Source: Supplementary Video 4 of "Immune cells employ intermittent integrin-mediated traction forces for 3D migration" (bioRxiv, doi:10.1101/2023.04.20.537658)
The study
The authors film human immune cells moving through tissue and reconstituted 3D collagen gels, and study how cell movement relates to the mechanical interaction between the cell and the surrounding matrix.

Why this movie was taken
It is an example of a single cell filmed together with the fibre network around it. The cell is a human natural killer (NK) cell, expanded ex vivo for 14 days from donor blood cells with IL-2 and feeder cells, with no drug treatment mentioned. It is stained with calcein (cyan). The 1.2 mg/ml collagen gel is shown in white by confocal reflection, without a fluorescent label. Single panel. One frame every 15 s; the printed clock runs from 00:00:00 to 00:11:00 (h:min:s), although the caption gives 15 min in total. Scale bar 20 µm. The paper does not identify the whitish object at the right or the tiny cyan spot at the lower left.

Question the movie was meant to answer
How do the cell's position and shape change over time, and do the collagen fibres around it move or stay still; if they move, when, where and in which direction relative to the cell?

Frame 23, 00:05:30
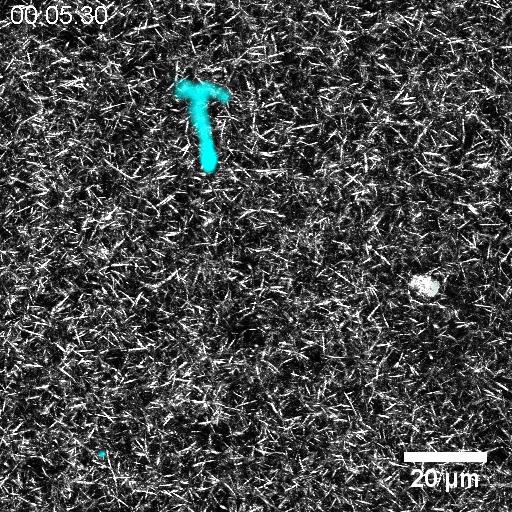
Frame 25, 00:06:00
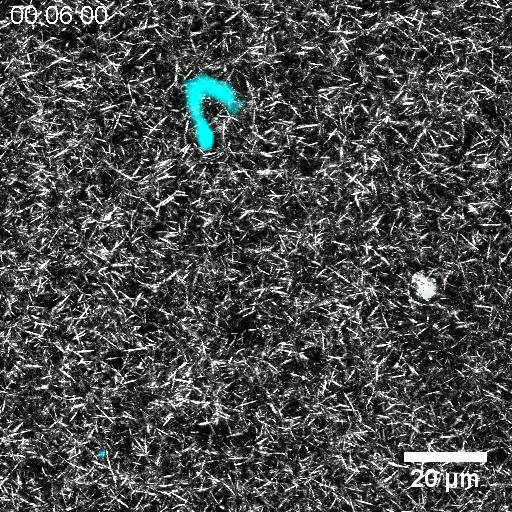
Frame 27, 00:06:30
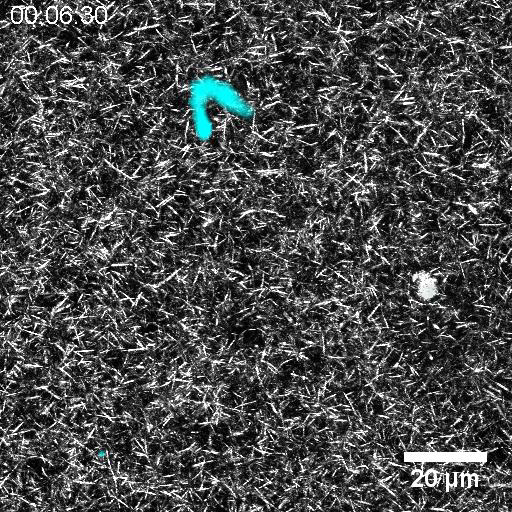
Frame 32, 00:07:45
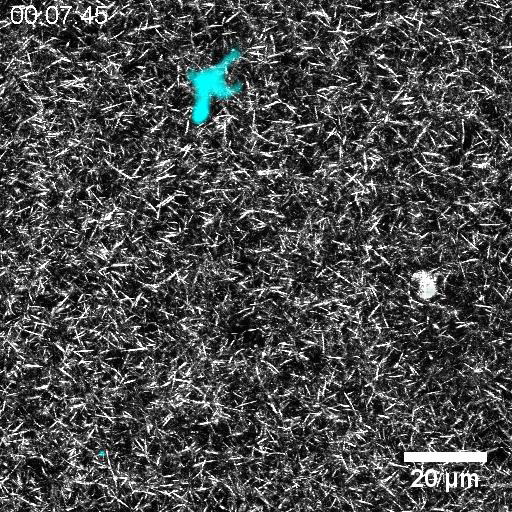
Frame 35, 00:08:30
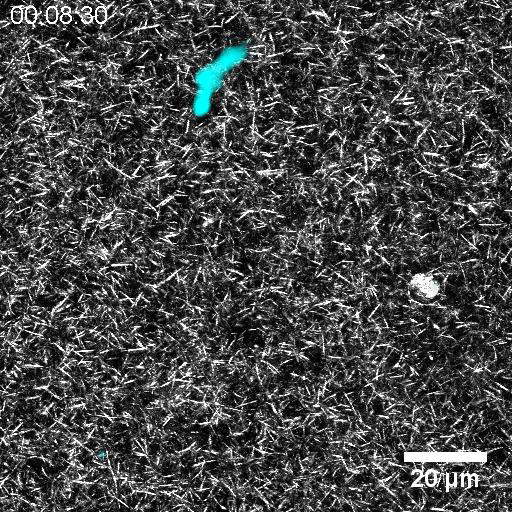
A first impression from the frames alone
A failing protrusion pulls the matrix as it retracts and lets go later. Seen/measured: when the arm shortens by 3-4 µm at 6:45, fibres more than 10 µm beyond its tip follow by up to 0.4 µm, and by 7:00 a crossing nearly 30 µm away has moved about 0.2 µm toward the cell. Between 8:00 and 8:15, as the arm fades to a shoulder, those fibres recoil by 0.2-0.3 µm (locally 0.6 µm) although the rear hardly moves. So one of the farthest-reaching pulls comes from a route being abandoned, not from forward propulsion. Inference: the arm stays coupled by adhesion or entanglement while actomyosin shortens it. This could be a way of testing or disengaging a route, or just a by-product of retraction.

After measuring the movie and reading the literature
Two doomed side arms pull, then release together
In one event in one cell, an immune cell slowed in a collagen gel shortened a side arm it then gave up while fibres 20-30 micrometres away moved toward it, but fibres on the opposite side moved in too and both sides sprang back together, so the pull looks like a two-ended squeeze and not the work of one arm.

What cannot be tested comes first: there is one event in one cell in one plane, without cytoskeletal or adhesion markers. Cause and function stay open.

The fibre movements themselves are real. Two independent registrations agree and distant collagen is still to 0.01-0.03 µm. Between 6:30 and 7:00 the hooked arm shortens by several micrometres. Collagen about 8 µm beyond its tip moves about 0.4 µm toward the cell, at 21 µm about 0.26 µm, and at 31 µm about 0.1 µm. Between 8:00 and 8:15 these fibres spring back 0.2-0.3 µm while the matrix behind the cell stays put.

The reading that the failing arm did this alone is not supported. On the upper-left side the matrix moves inward in the same frames and springs out in the same frame. The displacement lines have two foci: one at or just beyond the arm tip, one at a stub on the upper left. Both extensions are present until 8:00 and gone at 8:15. Loading began before the arm shortened, and the tip mostly slips: about 0.4 µm of matrix motion for 3-4 µm of retraction. I read this as one burst strung between two side anchors. Contraction of the whole body is a live rival.

This is the strongest burst of the movie by total inward displacement. Its final release runs along about 24 degrees, some 75 degrees from the departure direction. The contrast has limits: the cumulative axis was 37-54 degrees, a partial release at 7:15 ran along about 66 degrees, and equally abrupt releases occurred at 5:00 and 5:45 along the cell's long axis. Sudden two-sided release is therefore ordinary for this cell; only the side-to-side anchoring is unusual. Slow during the burst and faster afterwards matches the paper's bursts.

It is not a general property of losing branches: 1 of 5 lost-branch episodes here and 0 of 4 in Video 5 pulled clearly. The scan is imperfect, since vector maps show local motion near another stub that the probe missed.

Retraction that pulls collagen is known in endothelial sprouts and fibroblasts, and myosin-driven retraction of losing protrusions in dendritic cells. What I did not find in print is a leukocyte burst strung between two rejected protrusions. One event cannot establish it. The decisive check is fast 3D displacement imaging of many branching NK cells, with and without beta-2 integrin block.

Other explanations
A. The retracting arm alone pulls and lets go (first reader). For: right-side vectors converge at the tip; the largest loading step coincides with its shortening. Against: simultaneous opposite motion on the upper left at load and release; loading starts before shortening; most other lost branches do not pull. About 12%.
B. Central cell-body contraction with passive extensions. For: two-sided symmetry, small fibre-to-tip motion ratio; this is also the paper's general picture. Against: foci at the two ends, not the centre. In one plane this is not excluded. About 20%.
C. Drift, focus change or display artefact. Against: far field still, opposite directions on the two sides, near-elastic return, match scores 0.69-0.95, no identical frames. About 2%.
D. A route-testing or disengagement programme: a functional gloss, untestable here; the within-movie counts do not suggest a rule.

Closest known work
Nearest: PMC6946139 (opened). Endothelial sprout in collagen: beads move toward a protrusion during its main retraction, and the authors conclude that contractile force in the protrusion pulls the matrix. Same: retraction-coupled pull. Differs: multicellular sprout, about 20 µm over 12 min, no competing branches or two-sided release. What is left as new: a single leukocyte, two rejected extensions, same-frame release, n = 1.
PMC2764386 (opened): fibroblast pseudopods pull collagen toward the cell; no net locomotion, 10-15 min sampling.
PMC7265309 (opened): dendritic cells retract losing protrusions by local RhoA/myosin II, also needed to resolve adhesions; no matrix displacement in the passages read.
PMC12307229 (opened): lamellipodium retraction goes with more central actin in dendritic cells; emphasis on pushing.
PMC7374753 (abstract only): force-exerting lateral protrusions in fibroblasts.
PMC9098560 (abstract only): fibre deformation around migrating cancer cells.

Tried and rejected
Drift, focus, repeated frames: rejected. 'Losing arms generally pull': not supported. In this movie 17 non-rear retraction intervals averaged 0.02 µm; by their own direction the arm gave 0.41 and 0.37, all other listed non-rear or flank intervals -0.19 to 0.17. By episode, 1 of 5 pulled: fork at 1:00-2:00 (within 0.09), right stub at 4:00-4:15 (-0.13, 0.09), left branch at 5:00-5:15 (0.06, -0.02), left half of the T at 5:30-5:45 (-0.03, 0.14), hooked arm (0.41, 0.37). Caveat: the single 8 µm probe can miss pulls; the vector maps show strong local motion beside the cell's upper right at f17-20, near the former right stub, and the upper-left stub at f30-33 was not picked up by the scan. Video 5, 0 of 4: upper cell's lower fork (-0.10 to 0.06), its front at f36-38 (0.03-0.11), lower cell's lower branch (-0.02, 0.07) and left branch (-0.08, 0.02); unassigned flank events there reach 0.4 µm, and part of the output was cut off. A block-matching call failed and was redone.

